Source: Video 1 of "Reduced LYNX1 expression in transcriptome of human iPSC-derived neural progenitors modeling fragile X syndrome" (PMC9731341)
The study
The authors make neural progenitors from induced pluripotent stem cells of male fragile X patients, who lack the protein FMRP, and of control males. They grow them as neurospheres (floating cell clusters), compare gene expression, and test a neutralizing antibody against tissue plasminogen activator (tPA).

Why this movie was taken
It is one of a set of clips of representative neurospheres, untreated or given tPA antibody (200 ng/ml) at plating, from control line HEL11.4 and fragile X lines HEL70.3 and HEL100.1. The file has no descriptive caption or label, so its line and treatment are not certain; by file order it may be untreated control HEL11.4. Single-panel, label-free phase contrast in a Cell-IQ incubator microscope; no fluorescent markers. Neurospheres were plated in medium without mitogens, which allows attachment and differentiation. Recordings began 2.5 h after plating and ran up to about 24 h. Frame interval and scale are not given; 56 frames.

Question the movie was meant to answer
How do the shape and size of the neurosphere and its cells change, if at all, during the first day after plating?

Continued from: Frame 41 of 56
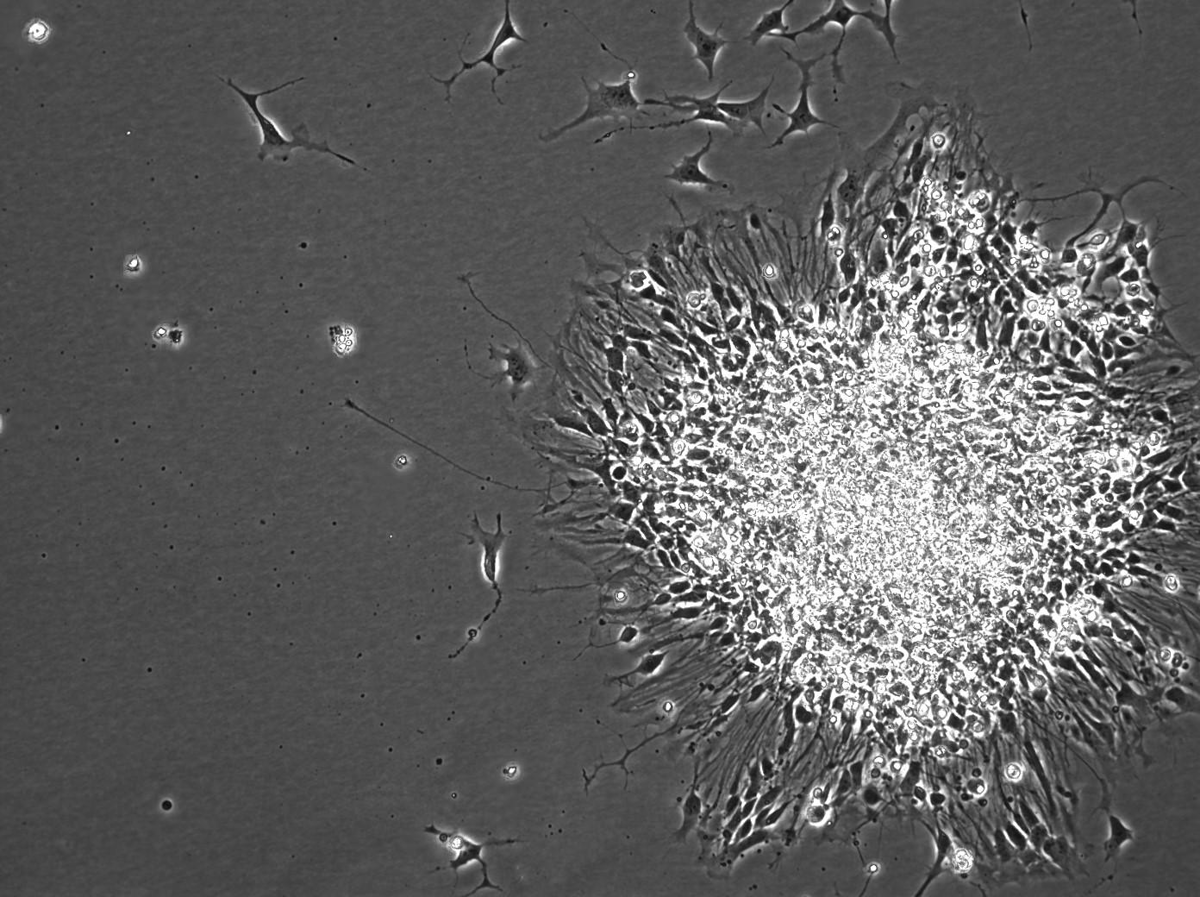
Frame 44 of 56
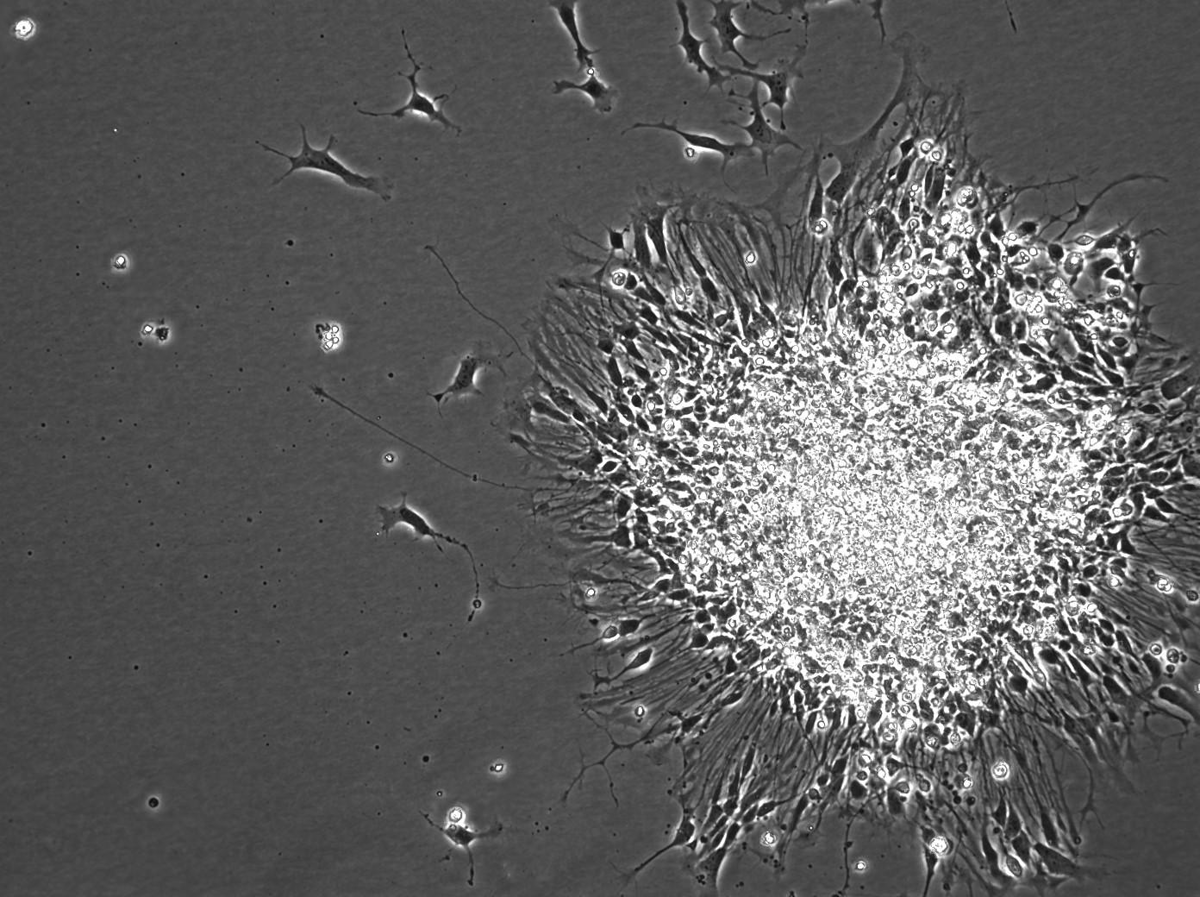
A scattering cell above the smaller aggregate has almost certainly divided. It rounds into a bright ball still tethered by a thin, probably retraction, fibre, stays round at the next time point, then is replaced by two touching, spread cells. Proliferation therefore persists late into the recording without added mitogens, among scatterers as well as at the rim.

The possible neurite and its companion both lengthen, the companion proportionally more, while a crawling cell beside them moves off. A third, finer process below them also advances, so sustained tip-driven growth is no longer confined to one or two cells; neuronal identity remains unproven. On the lower rim, the branched process reshapes its arms.

At the upper rim, some cell bodies now lie farther out in the fringe, suggesting they follow their leading processes, while the dense core changes little.

The upper isolated cell heads away from the sphere, its beaded tail bending behind with the picked-up particle near its end. The lower cell's refractile body stays at its edge, which fits attachment to the surface without uptake.

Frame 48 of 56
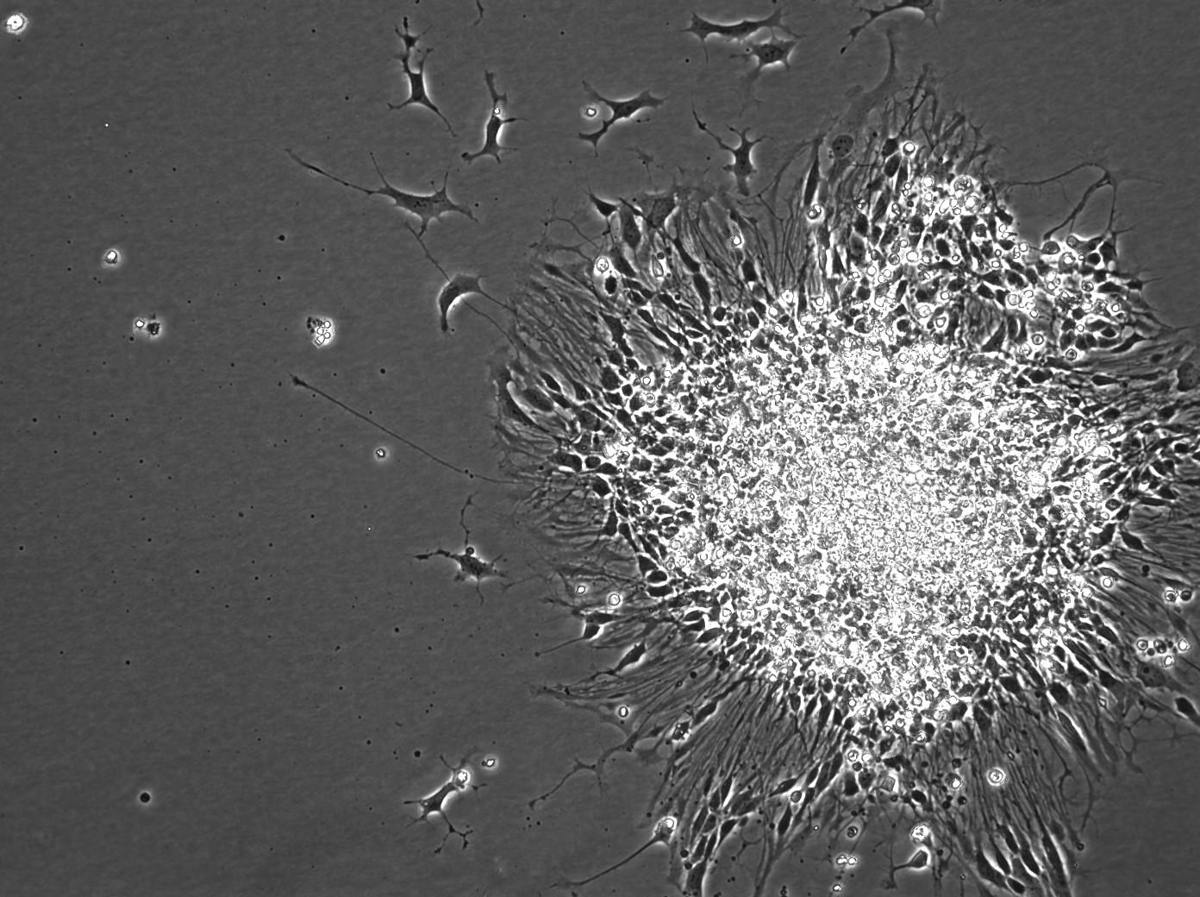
The scattering cells are still dispersing fast and exchanging brief contacts, while process growth at the neurosphere's rim becomes uneven. The possible neurite lengthens only slightly and straightens, perhaps under tension. Its companion now lies beneath a crawling cell, and its tip appears to meet a second scatterer that has moved toward the sphere trailing a long tail. The process survives this contact; whether it uses these cells as partners is unknown. The finer third process stops advancing and shortens slightly after the upper isolated cell extends a branch to its tip, so contact may have halted its growth. On the lower rim, a compact cell's process lengthens clearly.

The upper isolated cell reverses again, moving back along its beaded tail as if rear and front swapped, which fits undirected, repolarizing migration. The lower cell shifts position and its refractile body travels with it, so they remain attached; uptake is not shown.

At the upper rim, two cells that had lain lengthwise in the fringe spread into broad, flat shapes at its edge, so some rim cells can take on the form of the scatterers. The rim advances modestly and the core stays thick. No clear new division appears.

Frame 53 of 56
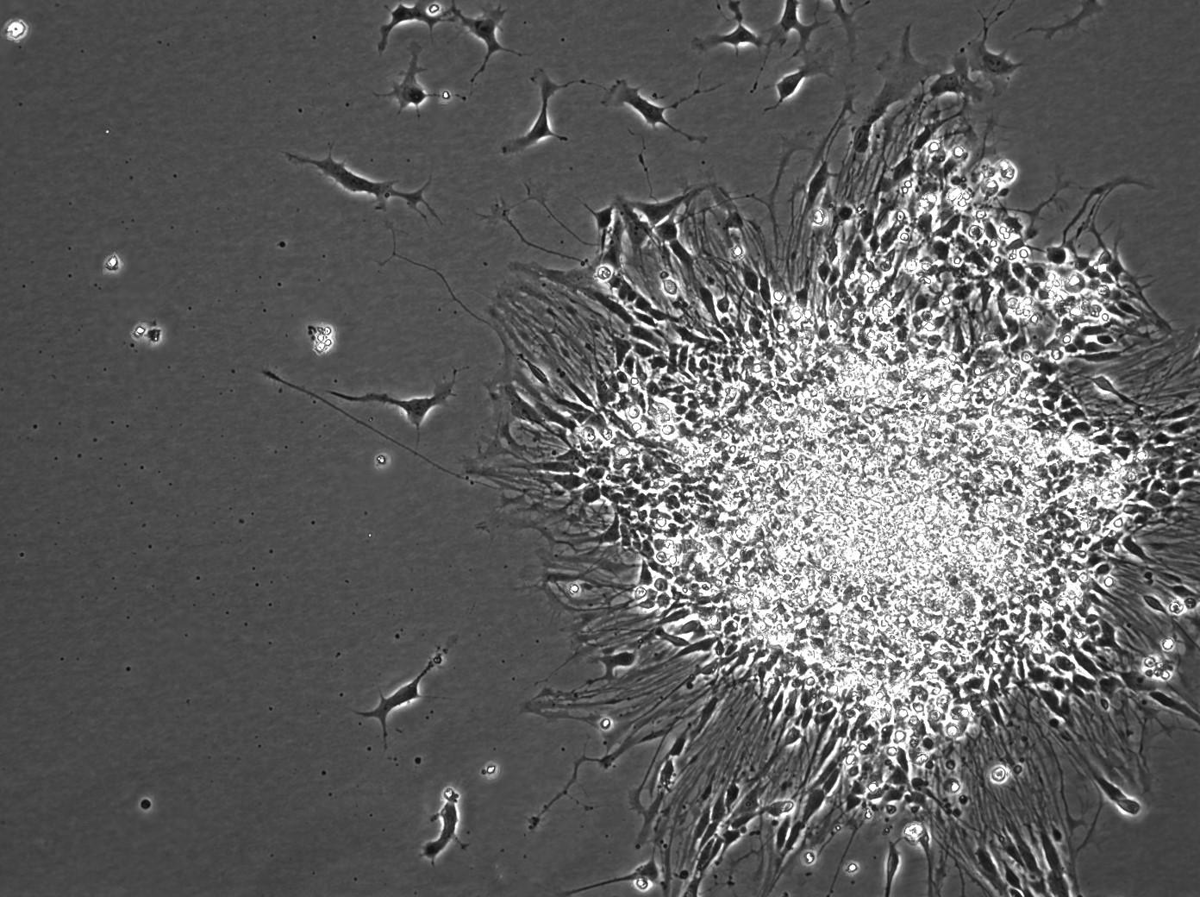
A cell at the neurosphere's edge has divided. One of the broad, flat cells that emerged from the upper fringe pulls in and brightens, appears as two touching round bodies at the next time point, and is then replaced by a spread cell beside a compact one, as unequal respreading of two daughters would give. At about the same time a rounded cell in the smaller aggregate shows a bar across its middle, like a metaphase plate, but its daughters cannot be traced.

The margin also seems to carry processes outward as much as it grows them. The possible neurite's tip and visible base advance by similar amounts, so this gain looks like translocation with the rim rather than net elongation. On the lower rim, the compact cell's body moves outward along its slender process, suggesting that process leads migration and need not be an early axon. A branched process on the upper rim does lengthen.

Both crawling cells leave the companion process, which persists and forks, one branch still pointing toward the upper cell; one crawler then moves beside the possible neurite. The upper isolated cell lingers over the finer third process, then polarizes and travels away with its beaded tail behind, and that process shortens. The lower cell shortens its own processes while keeping its refractile body. More scatterers lie above the sphere, possibly arrivals. The core remains thick.

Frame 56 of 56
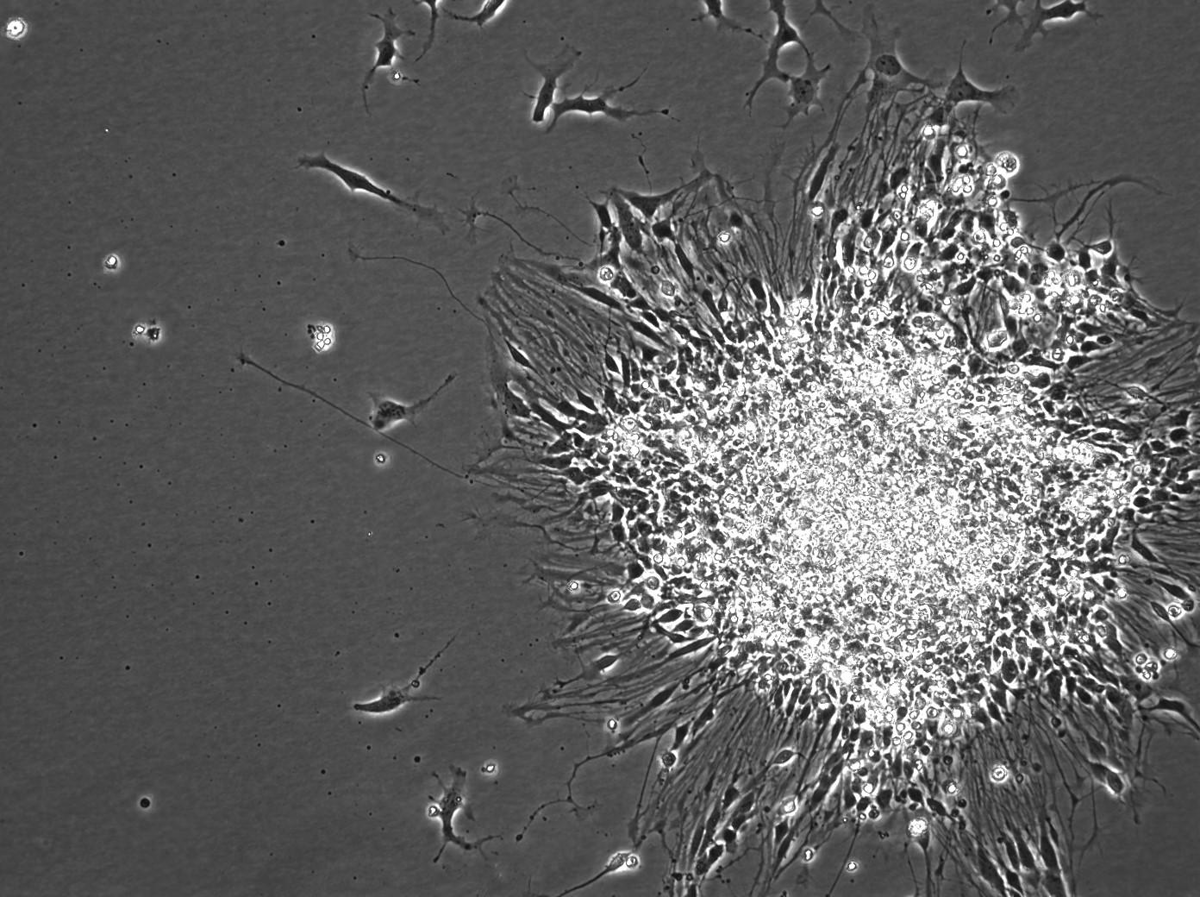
The possible neurite ends the recording extending at its tip again: it gains roughly a seventh of its length while its visible base stays put, so the translocation noted last time was only one phase of its advance. The crawling cell beside it withdraws its long outer process and gathers its body against the shaft, which keeps its course. The companion process loses the fork branch that pointed toward the departing crawler and keeps the outward one, fitting a growth cone that probes two paths and selects one. Both still need a neuronal marker.

The scatterers keep repolarizing. Two above the sphere come into contact, the upper isolated cell pulls into a compact form, and the lower one pushes out new branches with its refractile body still attached. No new division is clear.

Where the aggregates join, cell bodies draw apart, exposing fine processes beside a large ring-edged cell of unknown fate. Bright, round bodies, some large and filled with vesicle-like granules, lie in clusters over the smaller aggregate, probably dying cells. Over the recording, the sphere has become a thick core within a broad radial carpet, mainly through outward migration and process growth; division is seen among scatterers and, less often, in the rim, and remains hidden in the core.

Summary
The neurosphere converts from an adhesive ball of progenitors into a radial carpet. Its rim cells probably grip the substrate through integrins, pull outward by actin protrusion and stay attached to neighbours behind them. At frame 1 (about 2.5 h after plating) it is attached, with a short fringe. By frame 20 the fringe has lengthened, the smaller aggregate has flattened and joined it, and the broad cells once beside it have scattered. If frames are evenly spaced to 24 h, one frame is roughly 23 min and frame 20 falls near 10 h; this is an estimate.

Cells at the core's margin become resolvable mainly in the first half: the unresolved core loses roughly a quarter of its area by about frame 28, then stays nearly level while the rim keeps moving out. From frame 34 (roughly 15 h), several thin processes outrun the rim, and cell bodies follow some of them outward. Scatterers rounded and were replaced by cell pairs several times, most clearly around frames 24-30 and 41-44. Rim cells divided too: one compact cell shows an anaphase-like pair of plates at frame 37, and a broad edge cell becomes two at frames 51-53. Some proliferation therefore persists without added mitogens, as BrdU and time-lapse work on other human neurospheres found (PMC2951355). Scatterer contacts stayed brief.

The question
Partly answered. Shape and size change clearly: the compact sphere (frame 1) becomes a fringed, thinning spread (frames 20 and 34), then a broad carpet (frames 44 and 56). Its footprint grows at least 1.7-fold in width, a minimum because the margin leaves the field from about frame 22. Rim cells change from short and tapering to long and radial; scatterers repeatedly reshape.

Outward migration and flattening probably explain most of the enlargement, with a contribution of unknown size from rim division and from any division hidden in the core. With one sphere, no scale and uncertain line and treatment, the movie cannot show any effect of FMRP loss or tPA antibody. Two other clips of the set, also unlabelled, show a similar radial carpet and single crawling cells, but one carries many long processes from early on, so clips differ widely and single spheres are weak evidence.

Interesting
1. The broad cells scatter singly, while most rim cells move collectively; both divide. Two rim cells also flattened into a scatterer-like shape at the edge (frames 44-48), so these may be states that cells switch between rather than separate lineages. Two behaviours and division in both: high confidence; lineage or state: low. Test with clonal tracing, EdU, and SOX2, SOX10 and GFAP staining.

2. One process with a swollen tip, already present at frame 1, advances fastest in the first eight frames, pauses near frame 20, then grows about threefold by frame 56, alternating between elongation and translocation with its rim, while other processes led cell bodies outward. Early axons and migratory leading processes may look alike at first. Growth: high confidence; neuronal identity: moderate to low. Test with live tubulin and nuclear reporters, then TUBB3 and tau staining.

3. Both isolated cells collect material from the substrate and carry it to the end: the lower one a refractile body from about frame 15, the upper one a small particle from about frame 20. The upper cell repeatedly reverses, once along the tail holding that particle (frames 44-48). The tail could retain adhesions or deposited matrix that guide repolarization, and the carrying could be failed or slow engulfment of dead cells. Carrying and reversal: high confidence; guidance and engulfment: speculative. Test with faster imaging of actin and Rac activity, laser cutting of the tail, and a pH-sensitive label on debris.

